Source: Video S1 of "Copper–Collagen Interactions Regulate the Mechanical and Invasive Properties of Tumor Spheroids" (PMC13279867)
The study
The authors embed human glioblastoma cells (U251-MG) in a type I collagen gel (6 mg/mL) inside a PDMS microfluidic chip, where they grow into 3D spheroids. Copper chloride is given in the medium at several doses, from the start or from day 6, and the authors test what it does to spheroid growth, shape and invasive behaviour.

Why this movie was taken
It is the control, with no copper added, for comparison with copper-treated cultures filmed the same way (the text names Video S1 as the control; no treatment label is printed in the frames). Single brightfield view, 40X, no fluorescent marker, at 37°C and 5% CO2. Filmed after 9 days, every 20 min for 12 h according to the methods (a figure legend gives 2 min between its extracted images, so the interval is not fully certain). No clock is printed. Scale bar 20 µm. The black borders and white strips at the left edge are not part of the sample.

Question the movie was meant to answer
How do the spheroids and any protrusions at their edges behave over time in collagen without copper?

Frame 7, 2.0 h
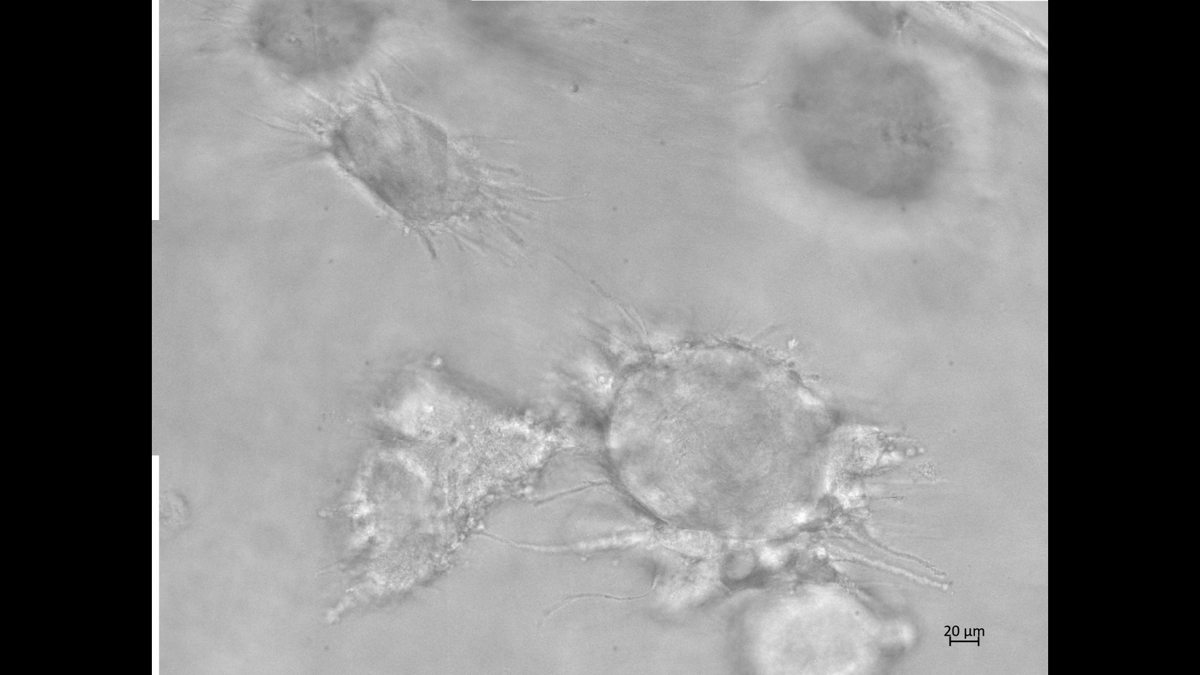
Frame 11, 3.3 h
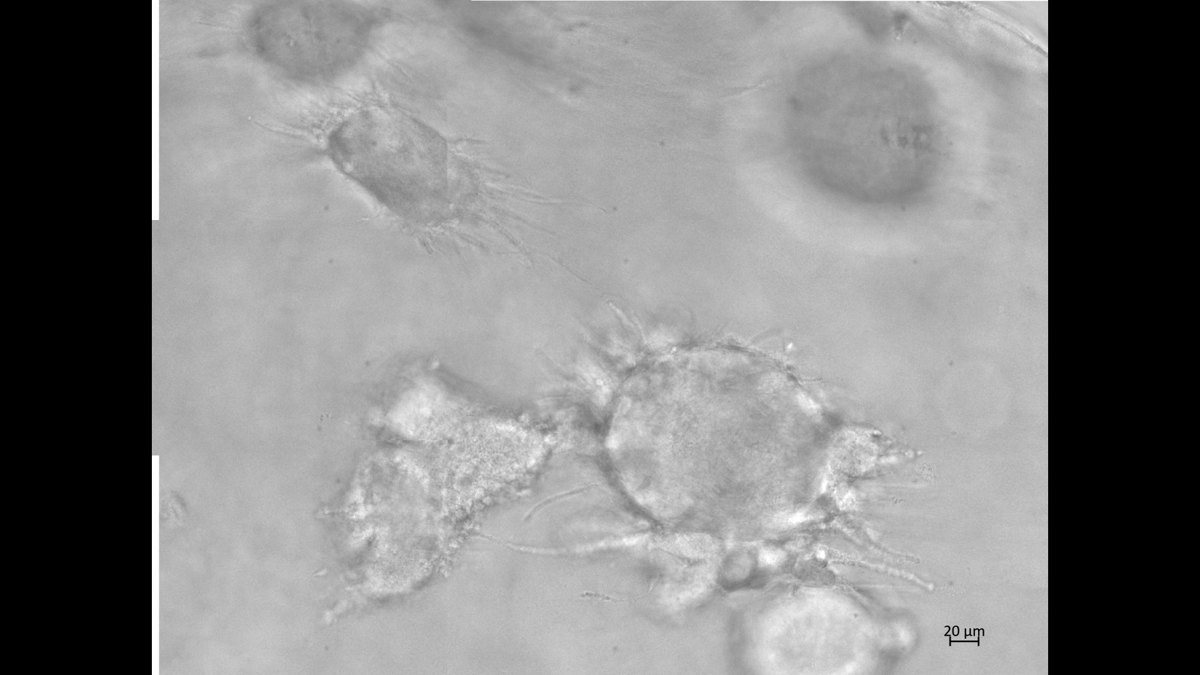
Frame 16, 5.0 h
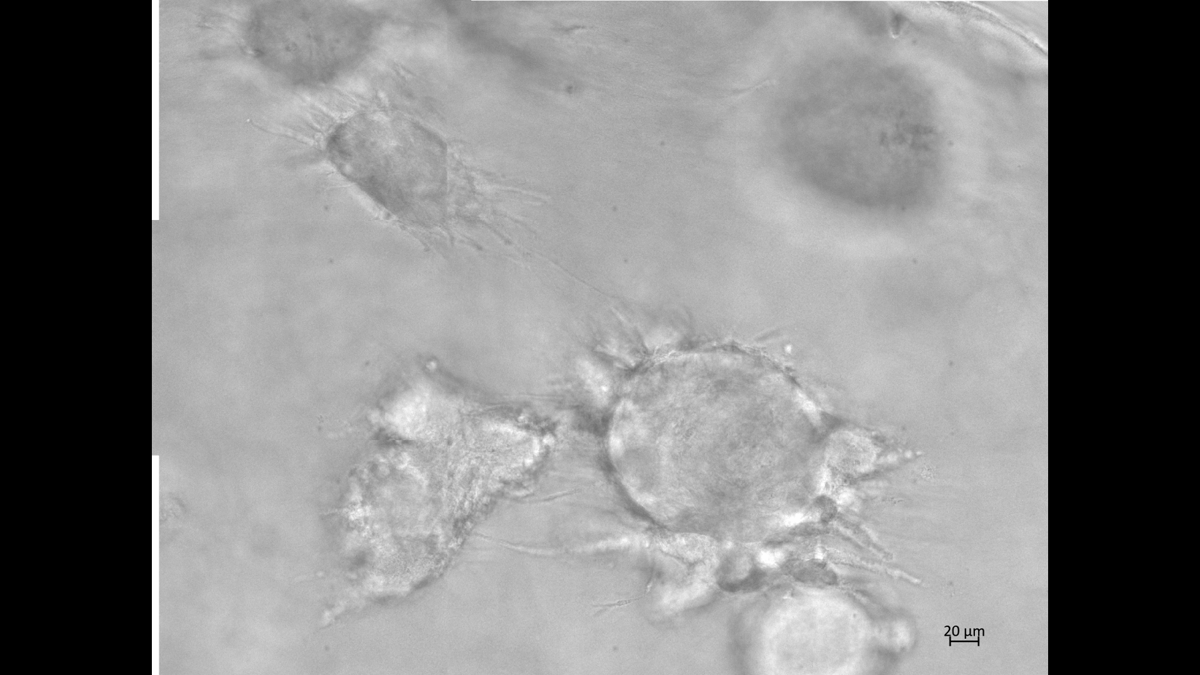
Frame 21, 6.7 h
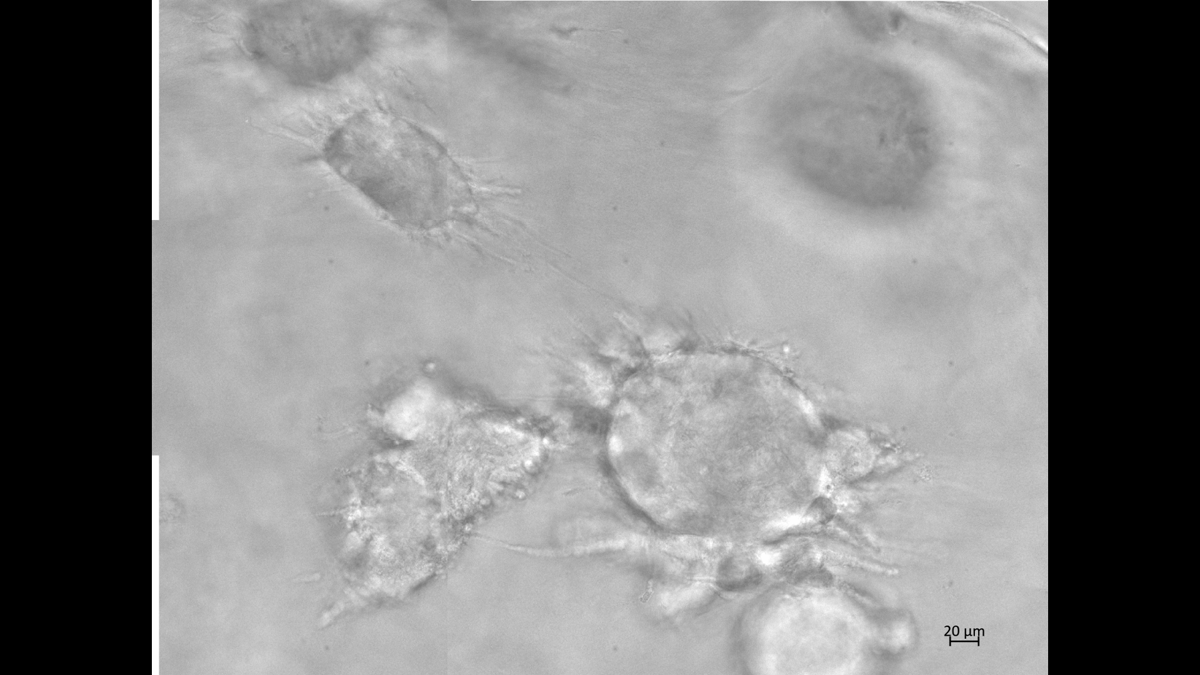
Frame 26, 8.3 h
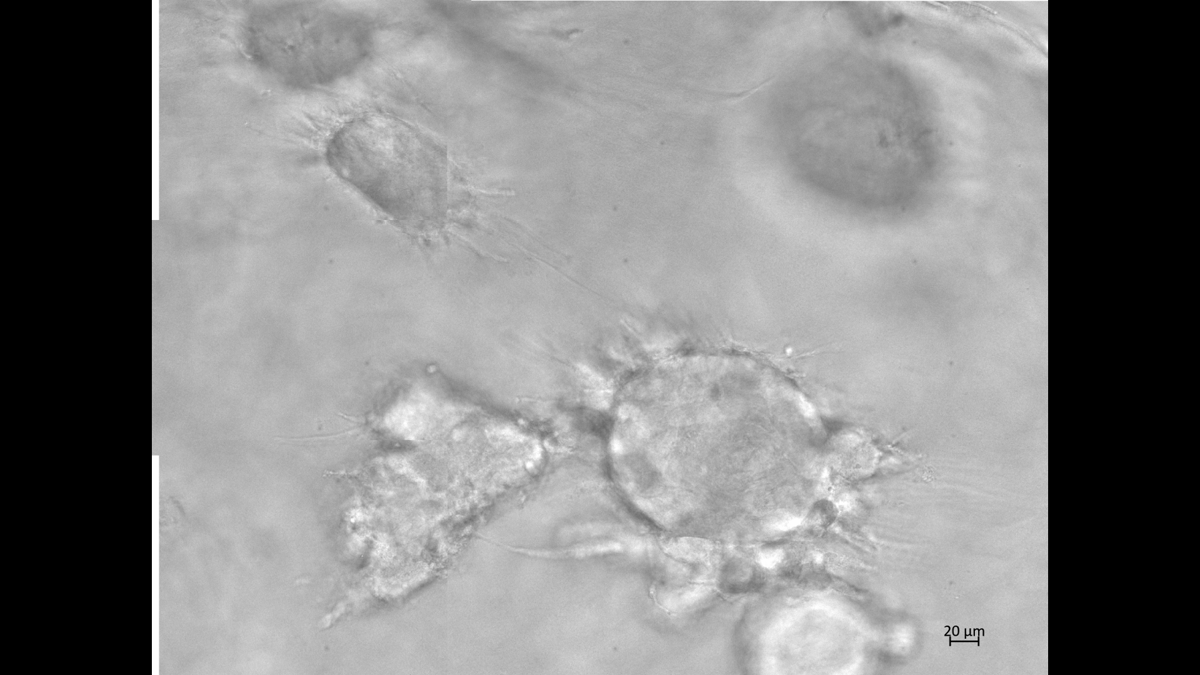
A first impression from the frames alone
One path between two spheroids is vacated from both ends in turn, then replaced by a parallel link. Seen: a thick process withdraws toward the large spheroid from about 1.3 h, leaving a thin straight line. From about 10 h a dark swollen tip on that line withdraws toward the smaller spheroid. Meanwhile a new thin process from the large spheroid's neighbouring flank crosses most of the gap and comes close to a fine process from the smaller spheroid. Inference: the two bodies may have contacted each other through overlapping processes on a shared fibre track, and released and remade the link over hours. Glioma cells are known to form long intercellular membrane tubes, but nothing here identifies these processes as such.

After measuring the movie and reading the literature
Two tumour clusters withdraw along one thread in turn
In one gap between two brain-tumour clusters, filmed for 12 hours, a thick cell process shrank back into one cluster leaving a thin thread, and about seven hours later that thread shrank back toward the other cluster; a new process grew nearby but was not shown to make contact.

This is one event, in one of two in-focus gaps examined, in the only control movie. What is missing matters most: the replacement link is not confirmed, and no test available here tells who owns each process or whether they touched.

The control spheroids in this collagen send out many protrusions, and the authors already say that these often interconnect neighbours. In the gap between the small and large spheroids, two withdrawals are clear. A dark tip recedes toward the large spheroid in frames 5-10, about 43 µm at 26 µm/h, leaving a thin line. That line stays well above random gel paths until frame 31. Then a second dark tip recedes toward the smaller spheroid, about 45 µm in 2 h. A kymograph shows both as opposite diagonals, absent from bands beside the path. Drift after frame 3 is small; a mild focus change accompanies the second withdrawal but would not make a travelling tip.

Behind the second tip the line sinks into the range of random paths (35-57 of 200 do as well). The thread was therefore mostly withdrawable, not a lasting fibre that brightfield can resolve. This counts against the shared fibre track.

The claimed replacement fails. A process from the neighbouring flank approaches, about 34 µm in frames 28-35 by hand reading, but its front was already moving by frames 19-24, before the second withdrawal. The last gap is not above random paths in any frame and lies beside a stitching seam; even the fixed middle segment is not above them.

I favour two protrusions sharing a course in projection and retracting independently (about 45%, inferred). A single process that thinned to a tether is nearly as likely (about 35%): the line appears as the first tip passes, and its join to the smaller spheroid is never resolved. Nanotubes that thin, break and retract into one cell are described, although faster. Non-contact at different depths remains possible; a thread in the other gap fades as an isolated fragment, as an out-of-plane process would. Other long processes in the movie also retract, so retraction itself is ordinary.

Figures 2-5 show growth, protrusions and connected controls but not this sequence; supplementary images could not be viewed. The four other movies show no such thread in sampled frames, but they are taken to be copper-treated. This is a measurable single example of known protrusion behaviour.

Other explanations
1. One process that thinned to a tether (about 35%). The large spheroid's process was attached to the smaller one, its bulk withdrew and left a tether, which came loose at about 10 h and was reeled in. For: same course, line seen as soon as the tip passes; PMC9030013 describes thinning, breakage and retraction of the remnant into one parent cell. Against: a tether lasting about 7 h and reeled in over 2 h is slower than that paper's quick recoil or few minutes.
2. Processes at different depths that never met (about 15%). For: in the other gap a thread shortens to an isolated fragment in frames 11-23, as a process tilting through the focal plane would; focus of the smaller spheroid shifts at frames 30-35. Against: both tips here are sharp and travel steadily on one course.
3. Debris sliding on a collagen fibre (about 3%). Against: the line falls to background behind the second tip.
4. Drift, focus or stitching alone (about 2% for the withdrawals). Against: diagonals absent in side bands. For the final junction of the new link, stitching or noise is a serious possibility.

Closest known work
Nearest opened: PMC9030013, nanotubes between mesothelioma cells on nanofibres, which stretch, thin, break and retract to one parent cell. Same: a thinning intercellular link withdrawn to one side in a fibrous setting. Differs: single migrating cells, quick or within minutes. What is left as new: one example between spheroids in collagen, two withdrawals in opposite directions hours apart.
PMC7226329 (opened): review of nanotubes and tumour microtubes; dynamic tips, thin branches from thicker tubes. No shared-path sequence in the passages read.
PMC13237313 (opened): review; mentions double filopodial bridges between two cells. Same: two-sided contact. Differs: single cells, molecular.
PMC9103681 (opened): glioblastoma clusters joined by ultra-long microtubes on collagen/fibronectin; collapse is drug-driven.
PMC10598779 and PMC13578765 (abstract openings only): glioblastoma nanotubes and mitochondria. PMC4773852 (abstract opening only): spheroids orient collagen radially.
Passages only were read in the opened papers.

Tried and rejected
Replacement link: not above 200 random paths in any frame 24-37, and beside a stitching seam. Fixed middle segment of the new outgrowth: not above random paths. Trigger by the second withdrawal: outgrowth starts earlier. Lasting fibre behind the second tip: within random paths, though a very faint fibre is not excluded and a faint line on a neighbouring course is visible by eye in frames 35-37. Continuity at the smaller spheroid's end of path 1: not resolved. Second example: the left gap shows a thread shortening to an isolated fragment and fading (frames 11-23), not a clean sequential withdrawal and possibly out-of-plane motion. Stage drift and repeated frames: jumps only in frames 1-3. Movies 2-5: no thread seen in sampled frames. My first null used only six or seven hand-placed paths; the 200-path version replaced it and sometimes includes spheroid-edge texture, which makes it conservative.

